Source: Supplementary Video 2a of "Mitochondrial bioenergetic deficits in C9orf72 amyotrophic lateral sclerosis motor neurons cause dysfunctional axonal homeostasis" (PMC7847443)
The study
The authors grow spinal motor neurons from induced pluripotent stem cells of ALS patients carrying the C9orf72 repeat expansion and from gene-corrected (isogenic) controls, and examine their axons and mitochondria.

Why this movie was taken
It belongs to an experiment in which neurons were given a lentivirus to overexpress PGC1α, a regulator of mitochondrial energy metabolism and biogenesis. This file shows a C9orf72 mutant neuron with PGC1α (label at top left); a companion movie shows the isogenic control with PGC1α. Mitochondria are labelled with mitoDsRed2, shown in white on black. Single panel: one stretch of axon of about 100 µm, with the surroundings black. Which end faces the cell body, and whether the stretch is proximal or distal, is not stated for this movie. Widefield fluorescence, 63X, maximum projections of a small z-stack, at 37 °C. 73 frames, about 5 s apart; the printed clock runs from 0 to 360 s. Scale bar 10 µm.

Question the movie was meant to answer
How do the labelled mitochondria in this axon behave over time, which of them move or stay in place, and how many are there?

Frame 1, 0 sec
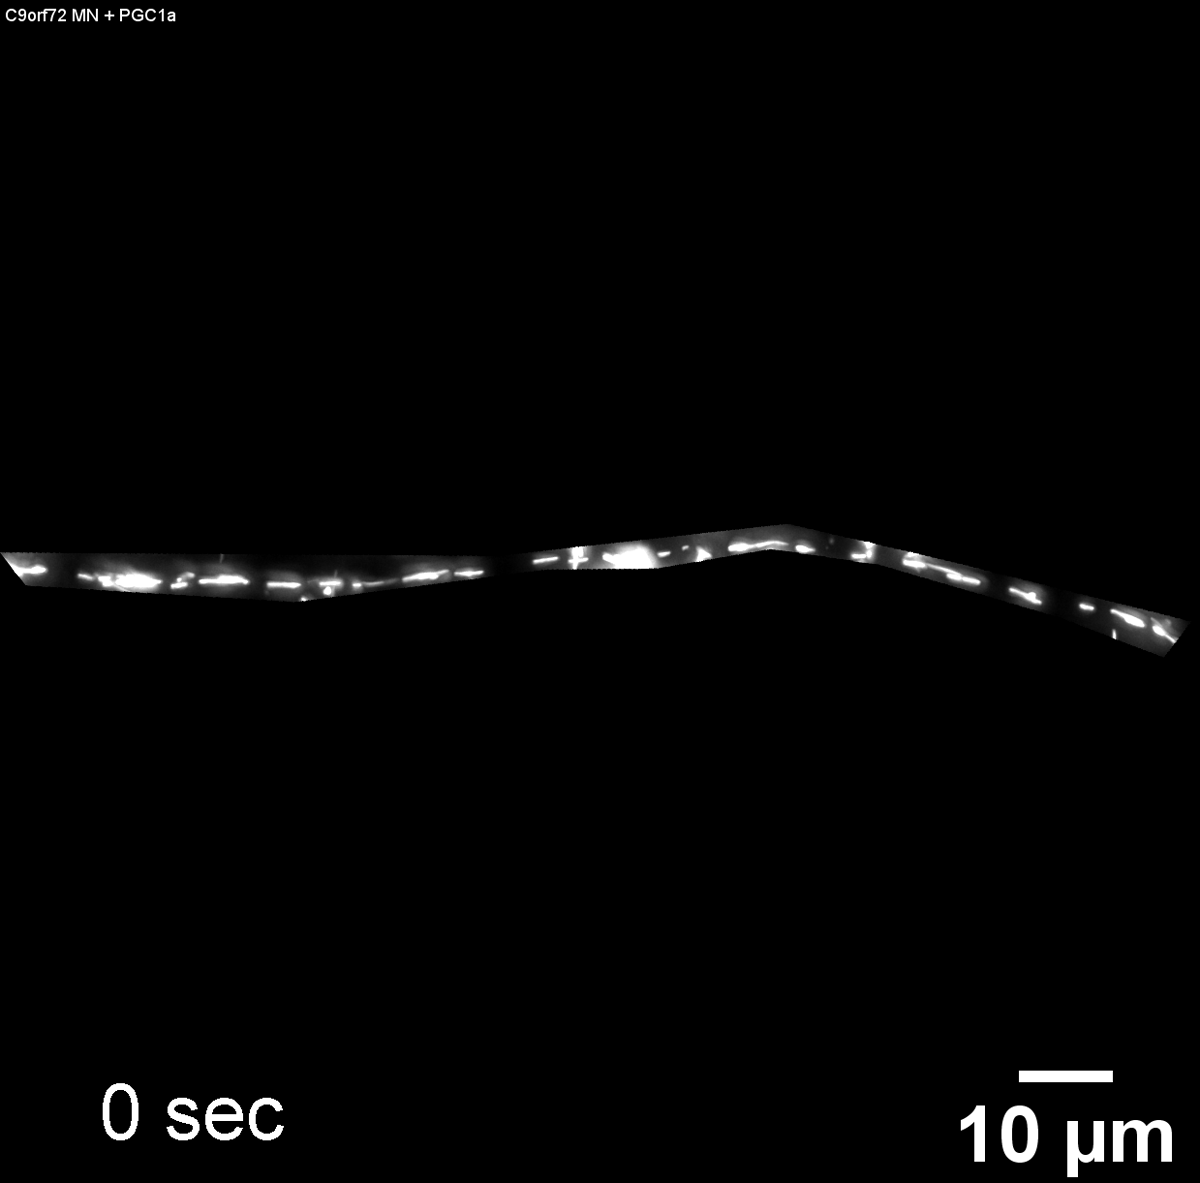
A motor neuron's axon can run far from its cell body, so it relies on mitochondria spread along its length to supply ATP and buffer calcium. Kinesin-1 carries them outward along microtubules and dynein brings them back, both through Miro/TRAK adaptors, while anchors such as syntaphilin hold many in place. In cultured axons generally, most mitochondria are parked at any moment and a minority travel, often at a few tenths to one µm per second. This neuron carries the C9orf72 expansion and also overexpresses PGC1α, which drives transcription of mitochondrial genes; the experiment asks whether that gives the axon more mitochondria and more moving ones.

At the start this stretch is well populated: mitoDsRed2 marks roughly 25 separable mitochondria or groups, mostly rods about 1–6 µm long lying along the axon, as expected of organelles on parallel microtubules. Spacing is uneven, with two dense accumulations, one near one end and one near the middle, and a few nearly empty gaps. The accumulations probably hold several mitochondria each, which widefield blur merges, so the count is a minimum for those sites; obliquely lying pieces cut by the crop edge may belong to crossing neurites. One frame cannot show motility, nor any PGC1α effect without an untreated comparison.

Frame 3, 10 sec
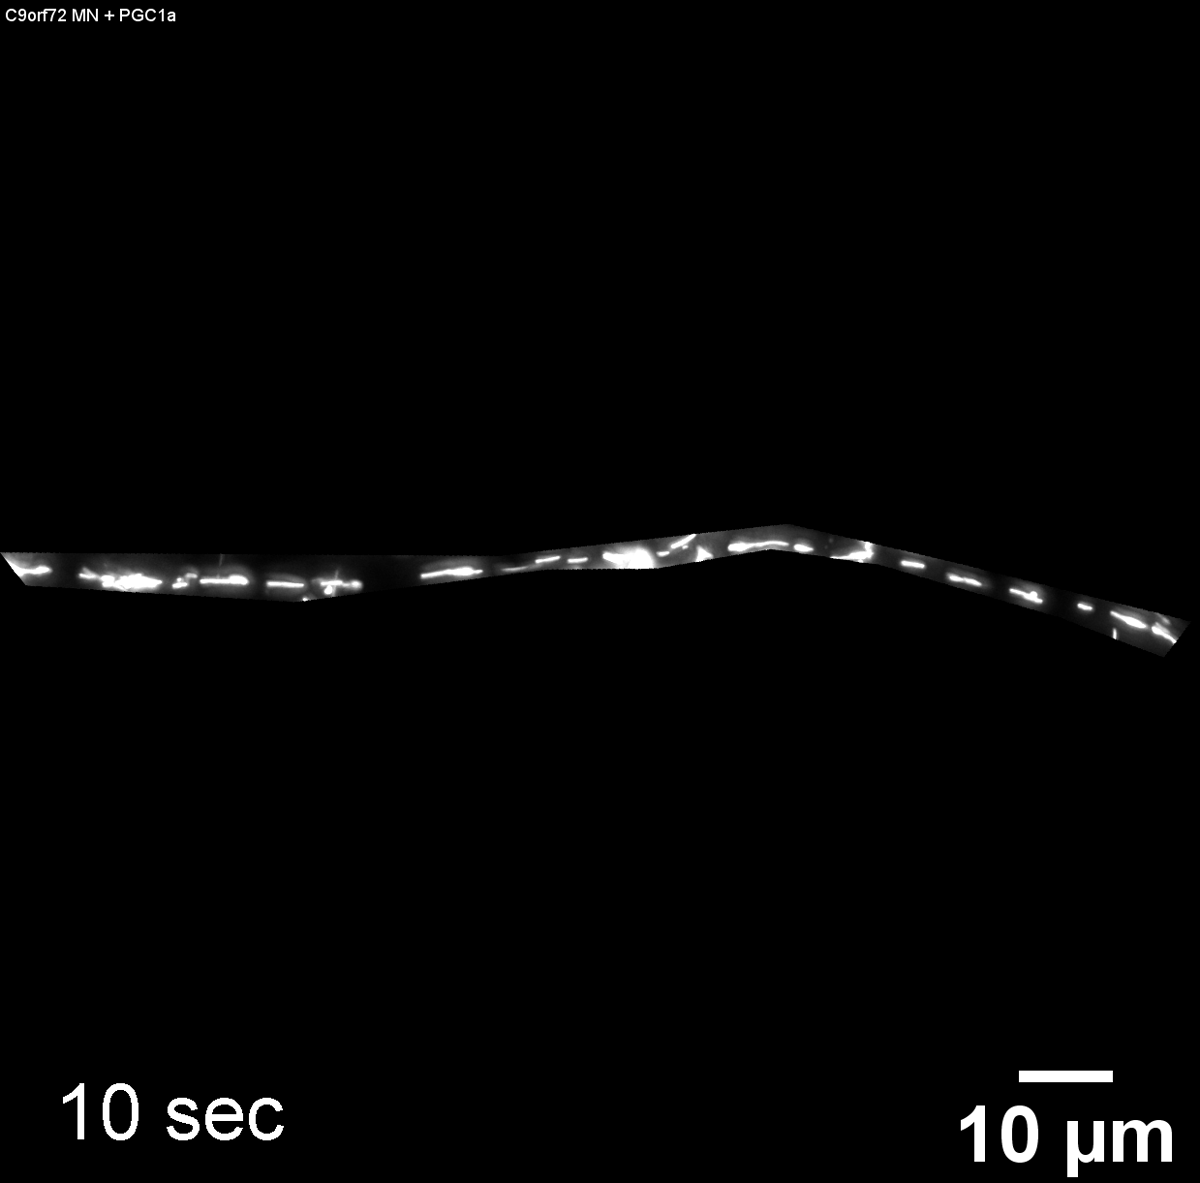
The axon already shows both behaviours: most mitochondria are held in place while a few travel. The two accumulations, the long rod at the bend and most rods toward both ends hold position over 10 s, as expected of organelles that are anchored or lack engaged motors.

Movement shows between these parked ones. A thin mitochondrion leaves the stretch beside two longer rods and clears a gap, those two come to lie as one continuous rod, and a faint thin one appears in the formerly empty gap beyond. If either the thin mitochondrion or the nearer rod made that trip, it averaged roughly 0.5–1.5 µm/s, a range consistent with microtubule motors; 5 s sampling cannot settle which. The joined rods may simply overlap, so fusion is not shown. Past the bend, a crowded group thins into two separate rods, probably because a mitochondrion moved out.

Near the central accumulation, one oblique piece disappears and another appears, cut by the crop, which supports crossing neurites. Without known polarity, none of this can be called anterograde or retrograde.

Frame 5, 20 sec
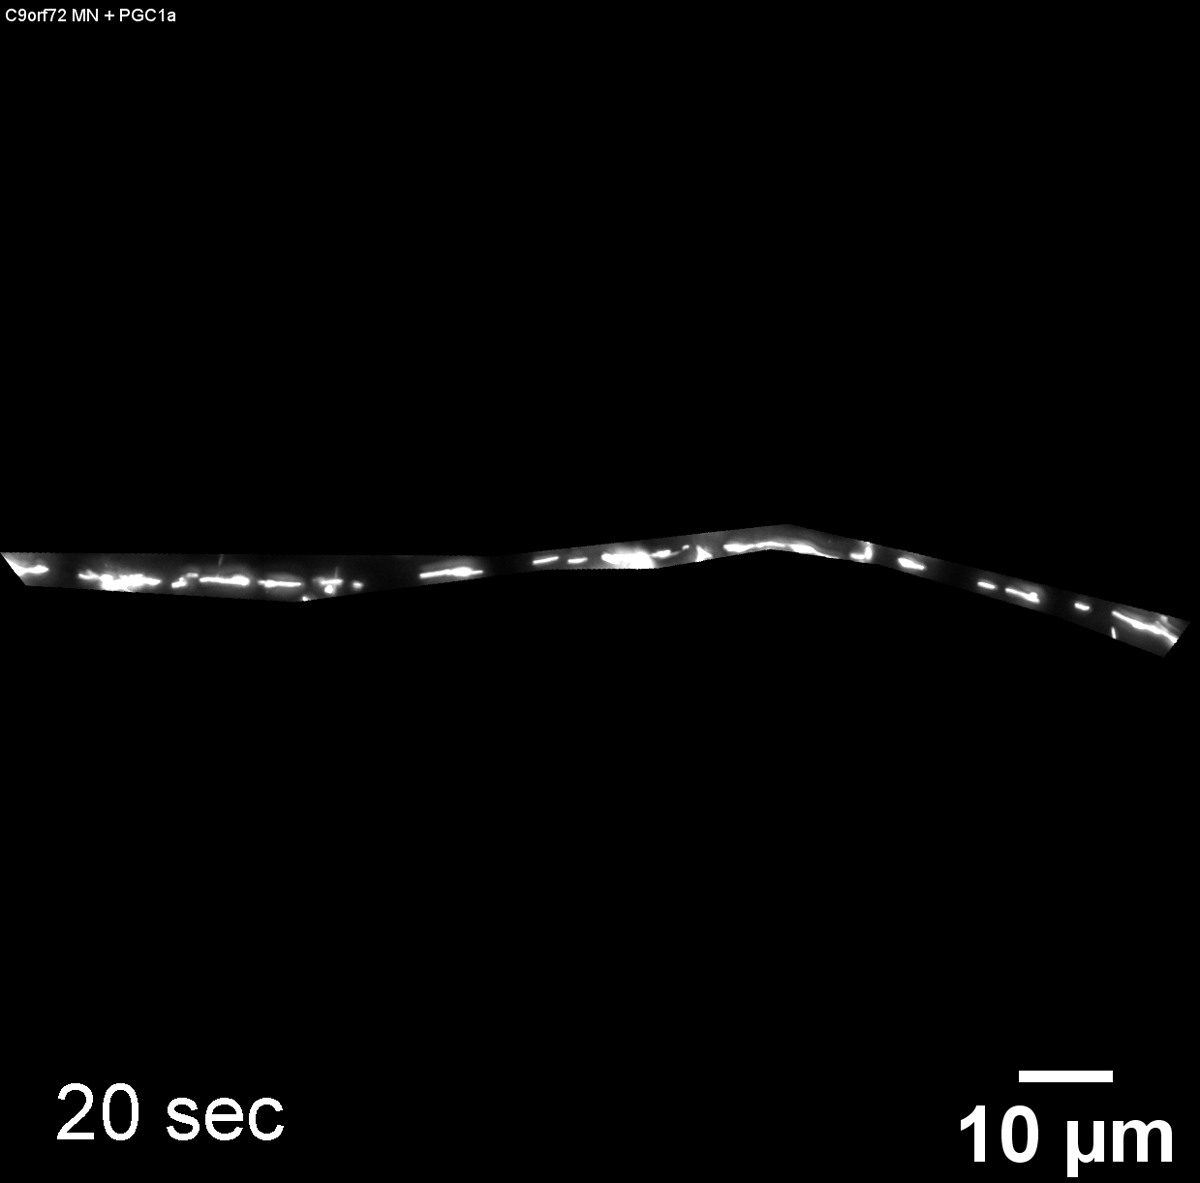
Motors are now carrying neighbouring mitochondria in opposite directions within this stretch, while the accumulations and most rods stay parked. Past the bend, a rod that looked single at 10 s is gone from its place by 15 s: a shorter mitochondrion lies about 2–3 µm farther from the bend and stays there at 20 s, while the next rod toward the bend becomes fuller and then longer. Probably two overlapping mitochondria separated, one by kinesin and one by dynein, at roughly 0.5–1 µm/s; fission is possible but not resolved. The run then pause is typical of axonal mitochondria.

Between 15 and 20 s, the rod at the bend and its small neighbour become one continuous strand, as a nearby piece farther along loses its tail. A mitochondrion probably moved 3–4 µm into the gap, overlapping or touching the others; lasting fusion is not shown.

The thin mitochondrion leaves its gap, destination unclear. These rearrangements change how many objects can be separated, not necessarily how many mitochondria exist.

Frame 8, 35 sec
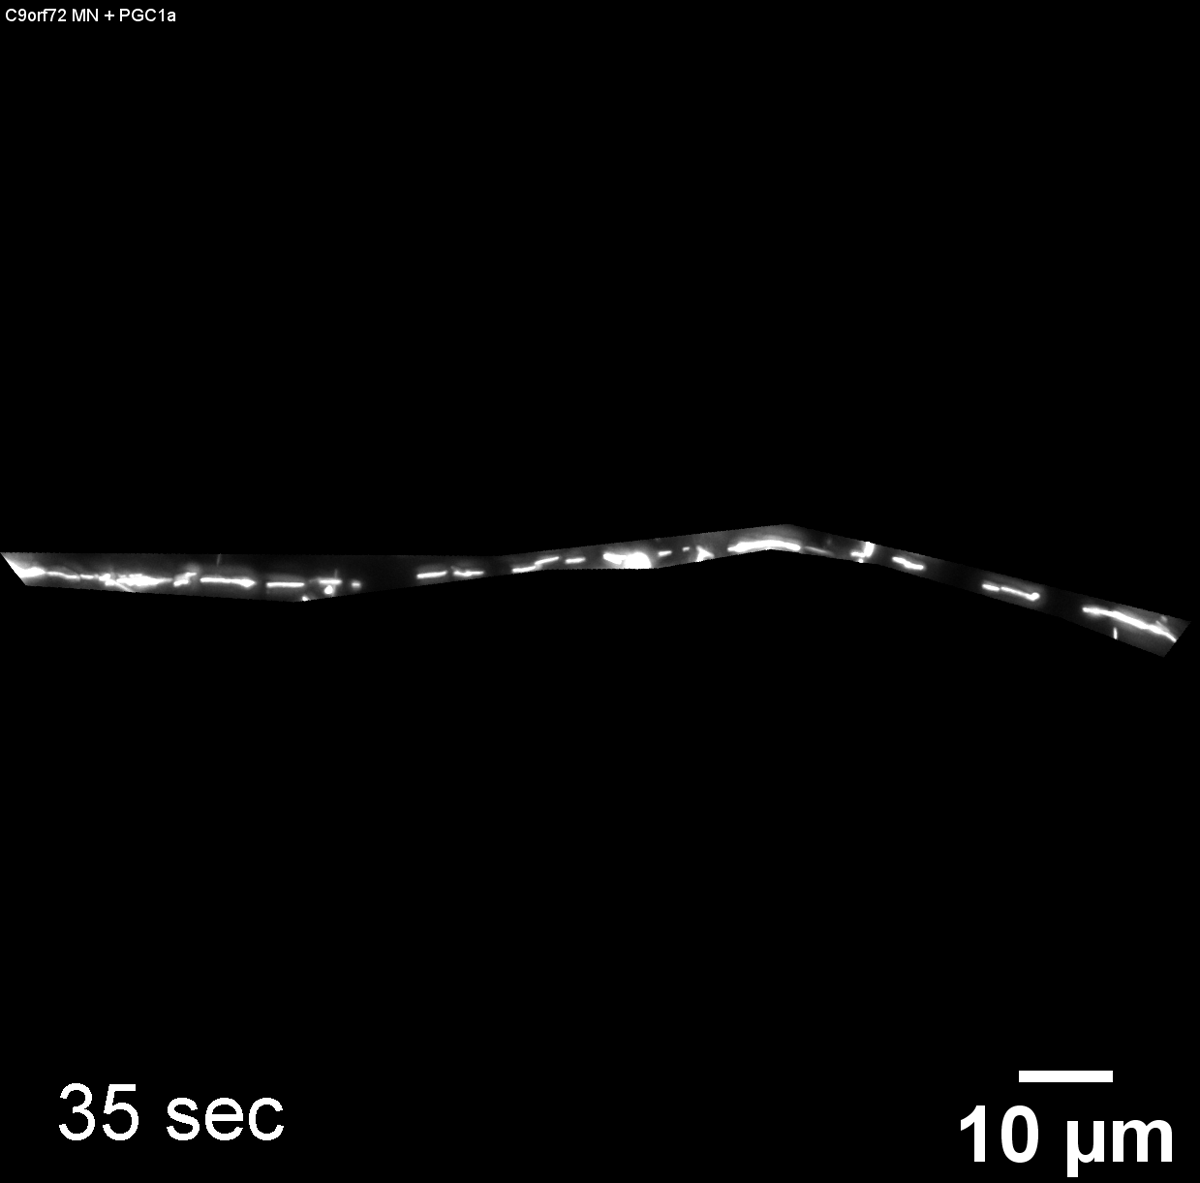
Motors keep moving individual mitochondria between parked ones, and this interval favours overlap over fusion for the strand at the bend. Its far end draws back about 2 µm by 25 s and 4 µm by 30 s, roughly 0.4 µm/s, leaving a shorter, thicker rod, as if the traveller slid alongside the resident mitochondrion. By 35 s a faint, thin one lies just past the bend.

Before the central accumulation, a rod lengthens and then splits into separate pieces. By 35 s one piece has probably crossed the gap at about 0.5 µm/s and reached the next rod. Near the opposite end from the bend, the dense accumulation loses its outer edge as a strand bridges the gap to the end rod, so a mitochondrion probably left it, heading the other way. Accumulations therefore exchange members while their cores stay put. At the far end, a small mitochondrion and the long rod now look continuous, through contact, overlap or fusion.

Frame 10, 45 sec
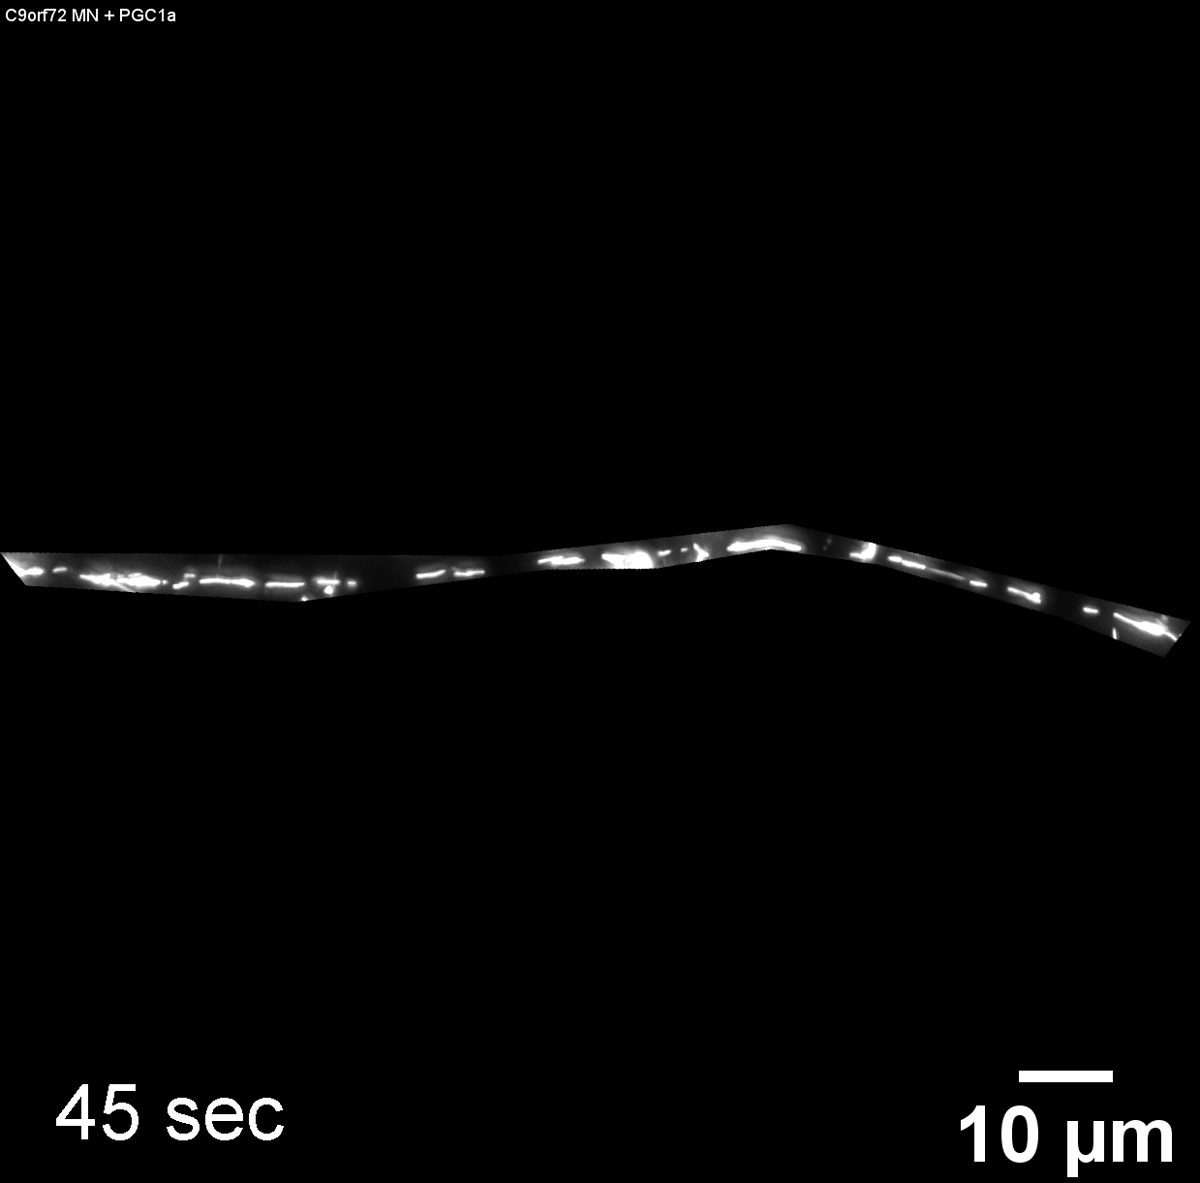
The axon's mitochondria separate again after contact, which makes lasting fusion less likely at the far end beyond the bend. There, the small mitochondrion and long rod that looked continuous at 35 s part by 40 s, each close to its earlier place, so they probably overlapped or touched briefly; fission is not excluded.

Before the central accumulation, the trailing piece advances about 2–3 µm by 40 s and comes to lie alongside the next rod. Past the bend, the faint mitochondrion leaves by 40 s, the next rod gains a bend-facing extension, and by 45 s a thin one lies beyond that rod. The steps are even, about 1.4 µm/s, so one mitochondrion probably passed the oblique mass and the rod without stopping. A short resident shifts toward it by 1–2 µm.

At the opposite end, the bridging strand gives way by 45 s to a short rod, about 1.5 µm long, in the formerly empty space between the accumulation and the end rod. A mitochondrion probably left the accumulation, crossed part of the gap and parked there. The bend rod and most others remain in place.

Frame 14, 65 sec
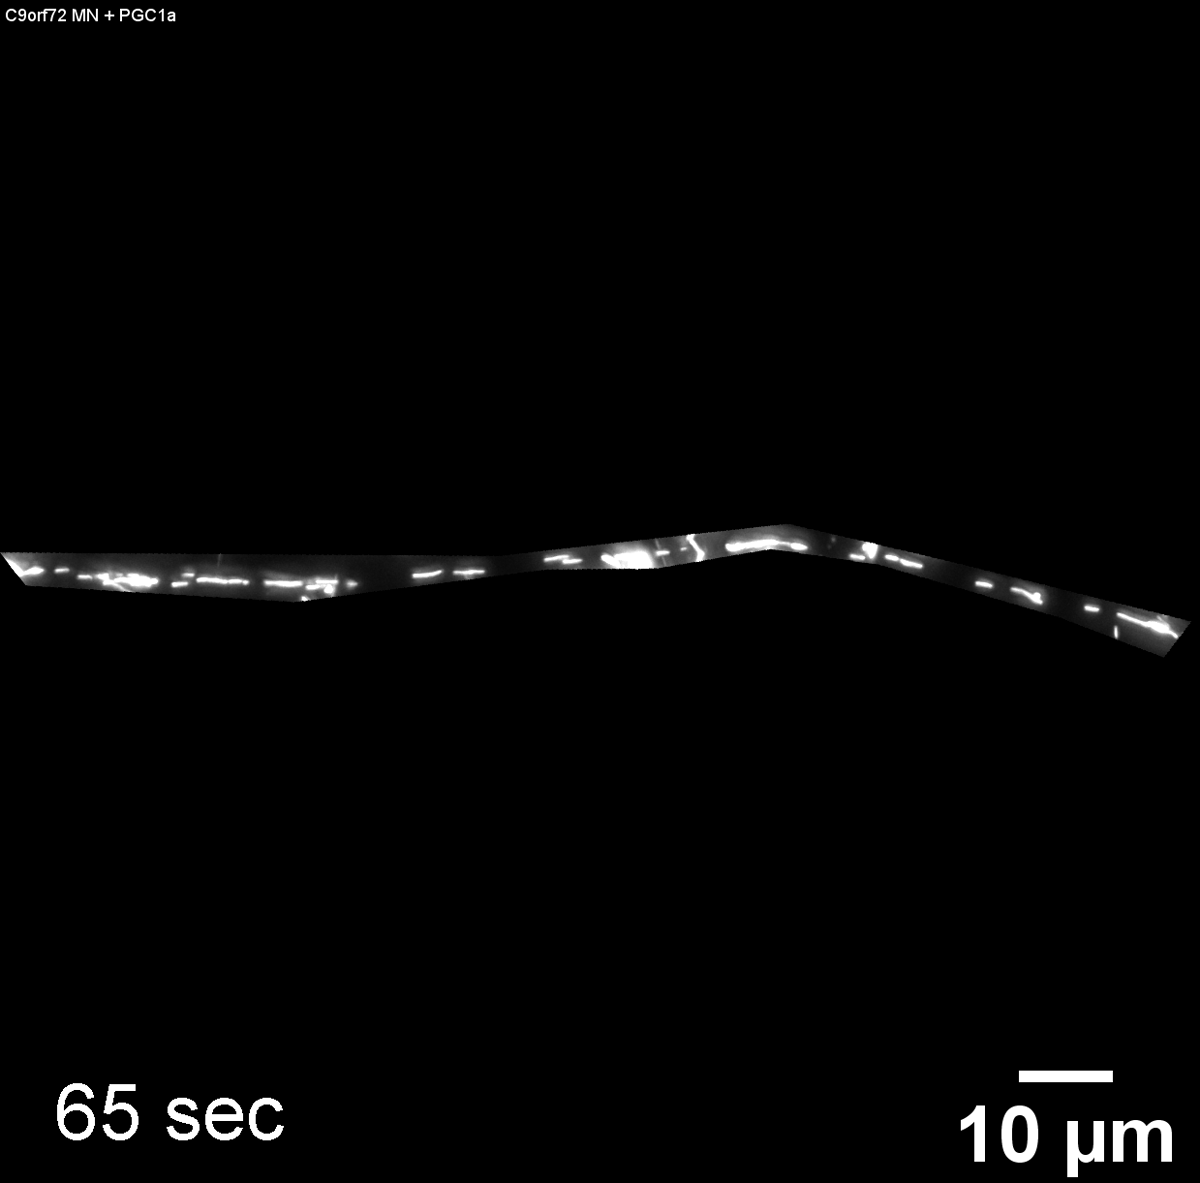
Motors carry mitochondria past parked neighbours, showing that a resident organelle need not block traffic. Between the outer dense accumulation and the long gap, two rods look joined at 55 s. They part by 60 s, when the second looks doubled, and by 65 s a new thin strand lies beside the next group. One traveller, sliding alongside the residents toward the bend at roughly 0.5–0.9 µm/s, explains this sequence better than fusion followed by fission. It may have left the outer accumulation, whose inner edge is now shorter.

Before the central accumulation, the paired rods extend about 1 µm toward it at 50 s, then shorten to two staggered pieces by 55 s, so the piece that had come alongside probably went on into the accumulation. Past the bend, the thin mitochondrion has left its gap by 50 s, and by 55 s a thin strand runs through the small mitochondrion near the far end. That fits the same outward traveller holding about 1.4 µm/s since 35 s and passing every resident on this arm.

An oblique mitochondrion near the bend now stretches across the axon's direction, probably in a crossing neurite. Most others remain parked.

